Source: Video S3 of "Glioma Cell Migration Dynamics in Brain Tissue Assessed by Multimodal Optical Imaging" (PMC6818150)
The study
The authors place human U251 glioblastoma cells on living 300 µm coronal slices of adult mouse brain, let them enter the tissue for about 4 h, and film them by confocal fluorescence microscopy. They ask which routes the cells take, how fast they move, and how they interact mechanically with their surroundings.

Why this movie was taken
It is one of the close-up recordings of single cells with a clear direction of migration, made at 40× to look at the local blood vessel while a cell migrates along it. No drug or other perturbation is applied. Green is GFP-actin, stably expressed by the U251 cell; magenta is isolectin IB4-Alexa Fluor 568, which labels the endothelial cells of the mouse blood vessels. Single panel, one frame every 20 s, with a printed clock from 0 to 980 s. Scale bar 50 µm.

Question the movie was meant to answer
Does the vessel change shape or position near either end of the cell during migration, and if so, in which direction relative to the cell?

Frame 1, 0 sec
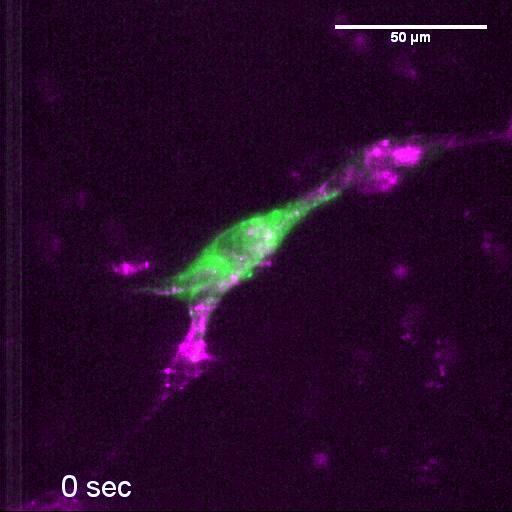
A human glioblastoma cell is stretched along a mouse brain capillary, using the vessel wall as its track. GFP-actin reports the tumour cell's cytoskeleton, and isolectin marks the endothelium, so cell and substrate can be followed together. In other work, glioma cells in brain slices pull on vessels with myosin through integrin and CD44 adhesions (PMC11082118). Those grips should load the vessel: a pulling front would draw the wall toward the cell, whereas a pushing one would displace it away. The slice has no blood flow, so perfusion pulses should not contribute to wall movement.

At the start the cell is already polarised in shape, a spindle about 70 µm long whose swollen middle probably holds the nucleus, in the region of weaker actin signal. One end tapers into a narrow process along the vessel, pointing toward a cluster of bright endothelial patches. The other end is broader and splits: a fine process leaves the vessel's line, while a second, faint GFP-actin process follows the endothelium around a sharp bend and ends at another bright patch, short of the fine isolectin spots beyond. The cell is therefore already in contact with the vessel well ahead of its body. The bend could reflect tension from the cell or simply the vessel's anatomy. A single frame cannot settle this, or show which end leads.

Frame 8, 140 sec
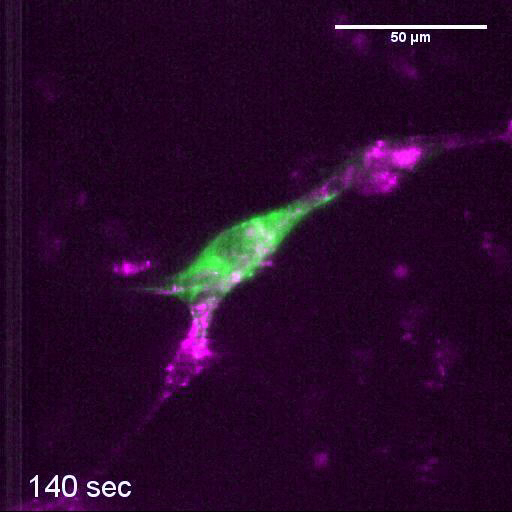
The cell appears to be reeling in the vessel beneath its broad, split end, while the body makes no clear advance. Past the bend, the bright endothelial patch and the fine spots beyond it shift together by roughly 1.2–1.5 µm toward the cell, whereas scattered isolectin-labelled spots elsewhere in the slice stay nearly fixed. That argues against simple drift and suggests a local inward pull. Actomyosin contraction transmitted through adhesions to the basement membrane would produce such a slow displacement, though local tissue relaxation remains possible.

The narrow end is not still: its actin-rich tip withdraws by a little over 1 µm toward the body. The endothelium beside it shifts only by fractions of a micrometre, so the vessel does not look equally loaded at both ends. GFP-actin redistributes modestly within the body, whose shoulder toward the narrow process becomes smoother. The nucleus, if it lies in the dimmer region, has not clearly advanced. Traction at the broad end would fit a leading front gripping its track, but a contracting rear could also pull the vessel inward, so the direction of travel remains open.

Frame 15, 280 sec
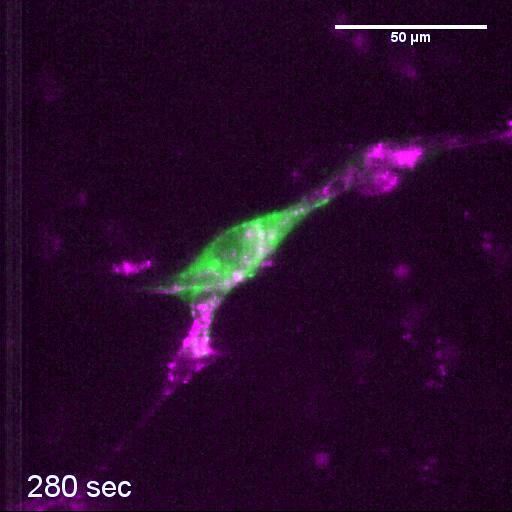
The cell's narrow process now looks like a retracting rear, while the opposite, broad end keeps its hold on the vessel. The actin-rich strip in the narrow process withdraws by another 2–3 µm toward the body, and the process thins. Isolectin spots close to its tip edge away from the cell by about half a micrometre to 1 µm, as if the wall slackens or slides rearward while the tail withdraws. Faint signal in the GFP channel around the endothelial cluster persists without following the tip, so it need not be an attached part of the tail.

Past the bend, the bright endothelial patch and its fine spots move roughly another 1 µm toward the cell, while isolated isolectin spots elsewhere stay fixed. This continued inward strain supports sustained local traction over simple drift. GFP-actin builds up in the process lying on this patch without its tip moving farther ahead, probably as the cell assembles actin where it grips the wall. At the same time, the dense actin mass between the presumed nucleus and the broad end shrinks to a compact spot.

The presumed nucleus becomes a better-defined dim oval and shifts about 1 µm toward the broad end, close to the limit of what can be told from actin redistribution around it. The broad end is now the likelier front.

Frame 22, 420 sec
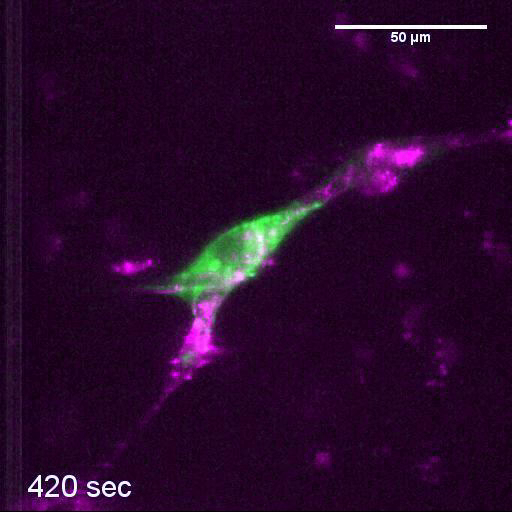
The cell is now extending its leading process well ahead of the body, and the vessel there is still being drawn in. At about 360 s a distinct GFP-actin focus emerges among the endothelial spots just past the bright patch, roughly 5 µm beyond the previous actin tip, and it strengthens by about 400 s and then holds. Local assembly at a growing tip or a new adhesion to the basement membrane would explain it, although a process shifting into the focal plane could look similar.

The patch creeps another 1 µm or so toward the cell, and the fine spots beyond it move somewhat farther, about 1–1.5 µm, while isolated isolectin spots barely shift. The vessel segment ahead may therefore be shortening under traction, consistent with a pulling front.

At the narrow end, the actin-rich strip withdraws another 3 µm, yet the neighbouring endothelial cluster shows no clear displacement. The presumed nucleus edges forward by up to 1 µm, about 1–2 µm since the start. Front traction, nuclear advance and rear retraction are therefore proceeding together, with the rear moving fastest.

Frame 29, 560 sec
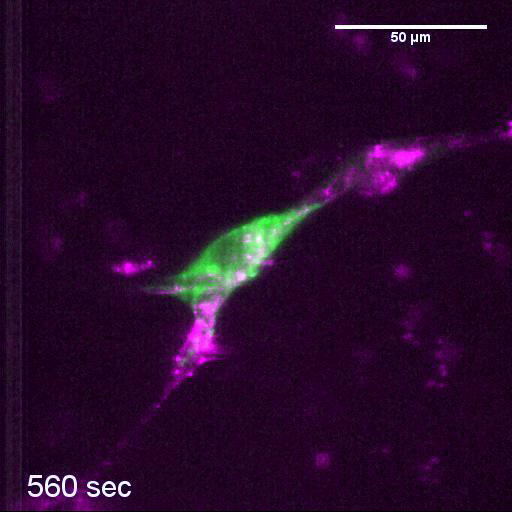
The cell keeps its grip on the vessel at the broad end while its narrow rear continues to slim, and its body creeps forward. Past the bend, the fine endothelial spots draw another 1 µm or so toward the cell and pack closer to the bright patch, while isolated isolectin spots stay put. The patch itself moves about half as far, perhaps because resistance from the vessel is catching up with the pull.

The GFP-actin focus ahead dims and draws out into a thin strand reaching the fine spots, with its tip keeping its place. This weakens the idea of one stable new adhesion; remodelling or a focal shift would fit better. The endothelial spots have meanwhile slid toward and past this tip, as expected if a process held in place is hauling its track inward.

In the narrow process the bright actin strip fades and tapers, and its tip withdraws by only about 1 µm, slower than before. The endothelial cluster beyond it may creep toward the cell by around half a micrometre, too little to show a rear pull, while spots closer to the tail continue to edge away from the cell. The presumed nucleus moves forward by about 1 µm, continuing its slow advance.

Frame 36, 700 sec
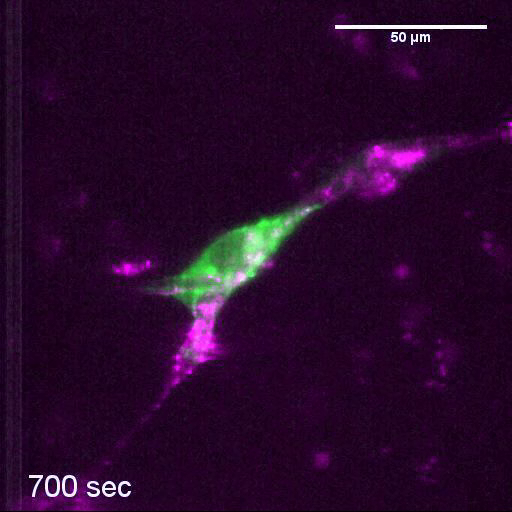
The cell's pull on the vessel comes close to a standstill, with the earlier inward displacement held rather than extended. Until about 600 s the fine spots still draw in by about half a micrometre to 1 µm, and the bright patch by less than 0.5 µm; afterwards both nearly stop and nothing springs back. Vessel resistance balancing the cell's pull would explain this, although weaker contraction in tissue that recoils only slowly would look the same.

The leading process changes more than the vessel. Its GFP-actin gathers again into a bright tip among the fine spots, reaching about 1 µm farther out near 600 s, then draws back by 3–4 µm into a blunt, dimmer end by 700 s. The vessel does not slide back with it, so either other contacts hold the wall or the tissue recovers slowly.

The cell body is still being remodelled. Its shoulder facing the narrow process sinks inward by roughly 0.5–1 µm, probably as cortical actomyosin squeezes the rear, and the presumed nucleus creeps forward by nearly 1 µm. The tip of the actin strip in the narrow process withdraws by less than 0.5 µm, so rear withdrawal has almost paused.

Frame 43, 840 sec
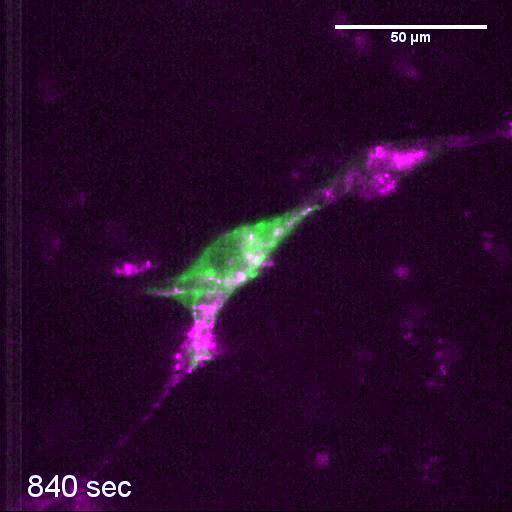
The cell regrows its leading process while the vessel ahead stays almost still, so protrusion and pull are not tightly coupled here. From about 740 s the blunt GFP-actin end pushes out again by 2–3 µm among the fine endothelial spots and brightens, briefly as several foci and then as a broad bright edge. Fresh actin assembly at a tip that is renewing its grip is the likeliest cause, though a focal shift could contribute.

The fine spots past the bend shift less than 0.5 µm toward the cell, and the bright patch hardly at all. That is far slower than the roughly 1 µm per 140 s seen earlier, but the displacement is still held. The separate isolectin-labelled patch near the fine side process moves less than 0.5 µm, too little to show that this process pulls on the tissue.

At the narrow end the actin strip withdraws by half a micrometre or so, and nearby endothelial spots drift a little farther from the cell. The presumed nucleus moves forward by a little under 1 µm. The body is therefore still sliding forward over a vessel that has almost stopped moving.

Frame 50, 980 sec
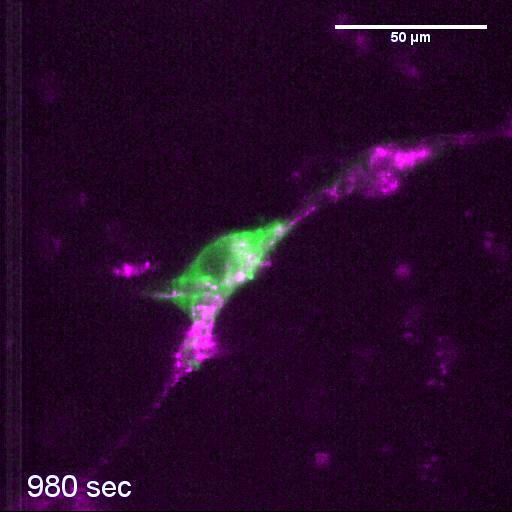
The cell has pulled its rear free of the vessel, settling its direction of travel: the broad end leads. Release builds up before it completes. The actin-rich tip of the narrow process withdraws by about 5 µm between 840 and 960 s, speeding up, then jumps another 6–8 µm within the last 20 s, leaving the bare endothelium as a thin isolectin line. Such a jump after faster and faster slipping fits adhesions failing under stored actomyosin tension. Fine actin-poor tethers could still remain.

The endothelial spots just behind the tail drift up to about 0.5 µm away from the cell before the jump and spring another 0.5–1 µm with it, while the cluster follows by about half a micrometre and isolated spots hardly shift. The rear was therefore probably holding some inward load on the vessel, which recoiled as the grip failed.

The presumed nucleus also speeds up, moving 2–2.5 µm from 840 to 960 s and roughly 1–2 µm more in the last step, while the front edge and vessel ahead stay nearly in place. Actin at the leading tip peaks near 880 s and then dims, without losing ground. The cell has shortened onto its forward grip, probably using contraction to bring nucleus and tail along once the rear anchors yielded.

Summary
A human glioblastoma cell uses a mouse brain vessel as its track and, over 980 s, reels that track in while its body slides forward. In other work, glioma cells in brain slices pull on vessels with myosin through integrin and CD44 adhesions (PMC11082118); none of these was labelled here. From 0 to about 600 s, the vessel ahead of the broad end is drawn toward the cell, by about 4 µm at the bright endothelial patch and 5–6 µm at the fine spots beyond it. After that it gains less than 1 µm and does not spring back, although the leading process retracts and regrows (700 to 840 s). The narrow rear withdraws by about 7 µm by 420 s, slows, then withdraws another 5 µm from 840 to 960 s and jumps 6–8 µm in the last 20 s. The presumed nucleus advances slowly for most of the movie, 5–7 µm by 960 s, with a further 1–2 µm at release. The front edge keeps its place. This looks like one contractile cycle: grip ahead, traction, progressive loosening of the rear, then release.

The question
Yes: the vessel moves near both ends, and in the same direction in space, from front toward rear. Ahead of the cell it moves toward the cell body and shortens locally (0 to 600 s), while isolated isolectin spots shift less than 1 µm, so drift is unlikely. This fits a pulling front; I saw no outward push there. Behind the cell, endothelial spots beside the tail move away from the cell, gradually by about 1–2.5 µm as the rear withdraws and by another 0.5–1 µm in the same 20 s as the release (960 to 980 s). The sudden part is probably elastic recoil after detachment. The gradual part could be recoil too, or wall passed rearward beneath the cell, since isolectin spots under the body also shift rearward by about 2 µm. The farther cluster rearranges by 1–1.5 µm or less, without one clear direction. The answer is firm for direction at the front, fair at the rear, for one cell. Force was not measured.

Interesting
1. The largest vessel displacement lies at the fine spots, which the leading GFP-actin tip reaches at about 360 s, but pulling starts before then and almost stops after 600 s while the tip stays active. Traction may therefore depend on several contacts along the process, and on vessel resistance, more than on the tip alone. The spots move at about 8–9 nm/s until 560 s, faster than the mean maximum of 2.2 nm/s reported for other glioma cells (PMC11082118). Confidence is moderate, from one cell. An adhesion label, laser cutting of the process, or myosin II inhibition would test it.

2. Faint signal in the GFP channel surrounds the endothelial cluster behind the cell from the first frame and persists, slightly weaker, after the rear snaps back. It could be membrane left behind, a second cell out of focus, or autofluorescence. Confidence in its persistence is good, in its identity low. A membrane label, z-stacks and unlabelled control slices would separate these.

3. Some isolectin spots overlapping the cell body travel forward with the nucleus by about 4–5 µm, while others stay or shift rearward with the vessel. The moving ones might be label or vessel material taken up by the tumour cell, or wall dragged along. Confidence is moderate that there are two groups, low for their identity. High-resolution z-stacks with an endosome marker would decide.

